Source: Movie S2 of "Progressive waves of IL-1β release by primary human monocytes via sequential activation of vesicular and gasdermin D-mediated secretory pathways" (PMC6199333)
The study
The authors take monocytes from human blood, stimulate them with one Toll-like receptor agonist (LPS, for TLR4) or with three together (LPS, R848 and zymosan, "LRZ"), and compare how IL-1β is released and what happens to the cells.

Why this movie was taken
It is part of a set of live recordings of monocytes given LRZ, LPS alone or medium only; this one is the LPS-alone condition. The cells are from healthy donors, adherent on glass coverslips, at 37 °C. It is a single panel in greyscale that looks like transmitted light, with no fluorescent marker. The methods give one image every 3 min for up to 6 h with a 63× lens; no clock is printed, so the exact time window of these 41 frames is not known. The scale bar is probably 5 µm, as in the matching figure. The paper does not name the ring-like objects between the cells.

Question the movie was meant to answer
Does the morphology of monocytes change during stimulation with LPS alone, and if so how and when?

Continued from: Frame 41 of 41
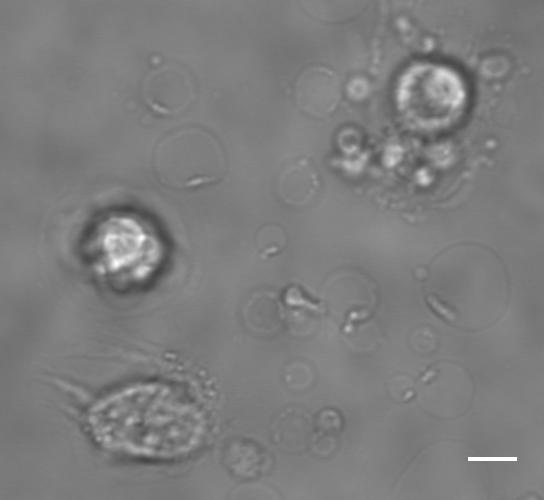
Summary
LPS acts through TLR4 to prime monocytes to make pro-IL-1β, but the frames show only cell shape. Times assume 3 min per frame and count from frame 1; time since LPS addition is unknown. At 0 min all three monocytes are spread, granular and ruffled. The middle cell loses its folds at about 6 min, blebs by 9 min and is a compact refractile mass by 15 min. By about 45 min it is a quiet, dense sphere of about 8 µm. At about 84-90 min it shifts by nearly 2 µm and its granules are rearranged into coarser clumps, by rolling or late contraction; afterwards it stays dense and nearly unchanged. The upper cell may put out a first bleb at about 48 min, and its folds give way to lobes at about 54 min. It blebs, contracts by 66 min, and then repeatedly scatters and regroups its lobes beside beaded threads, ending as a rounded body at 120 min. Cortical actomyosin probably drives these changes as part of apoptosis, since neither cell visibly swells or empties. The lower cell stays spread until about 102 min, when one flank starts to retract; by 120 min it is a smoother oval trailing fibres.

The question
The movie answers it partly. Monocyte morphology does change in LPS: ruffles are lost, then cells bleb, contract and round up. This happens in the middle cell at frames 3-16 and in the upper cell from frames 17-19 onward, with lobes still regrouping at the end. The lower cell changes little until it retracts from frame 35. The changes are therefore asynchronous and resemble apoptosis more than lytic death. Two companion recordings (S1 and S4) show what lysis looks like: cells flatten into pale ghosts, some with a clear balloon, and nothing here does that. In a third (S3, probably medium only; no condition is printed) no cell was seen to bleb all round and collapse as these two did. Small pores or permeabilisation would not show. Three cells with no death marker cannot show that LPS is the cause; spontaneous apoptosis and light damage remain possible, and IL-1β release is not visible.

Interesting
First, the upper cell's beaded threads and lobes move out and back (frames 23-41), so many apparent fragments are probably tethered. They may be beaded apoptopodia, known from dying human monocytes [PMC4490561], or retraction fibres. Some beads may be particles, because linked round bodies already lay at that margin before blebbing, and S3 also shows beaded strands. Confidence is low to moderate. Membrane dye with annexin V and fast z-stacks would show connections; ROCK or pannexin-1 inhibitors would test the mechanism.

Second, the two blebbing cells reach different states: the middle becomes a compact sphere that later rolls or rearranges, while the upper stays surrounded by lobes. This could reflect adhesion, caspase activity or simply time, or the middle cell may be rounded but alive. Confidence is low. Caspase-3/7 reporter, propidium iodide and a mitochondrial potential dye in many cells would separate these.

Third, the lower cell's refractile particle moves in and out of its outline before it is lost during the late retraction. Surface carriage is likelier than stable uptake (moderate confidence), though its identity is unknown. Labelled beads with a pH-sensitive dye would distinguish them; longer imaging would show whether retraction precedes blebbing or migration.

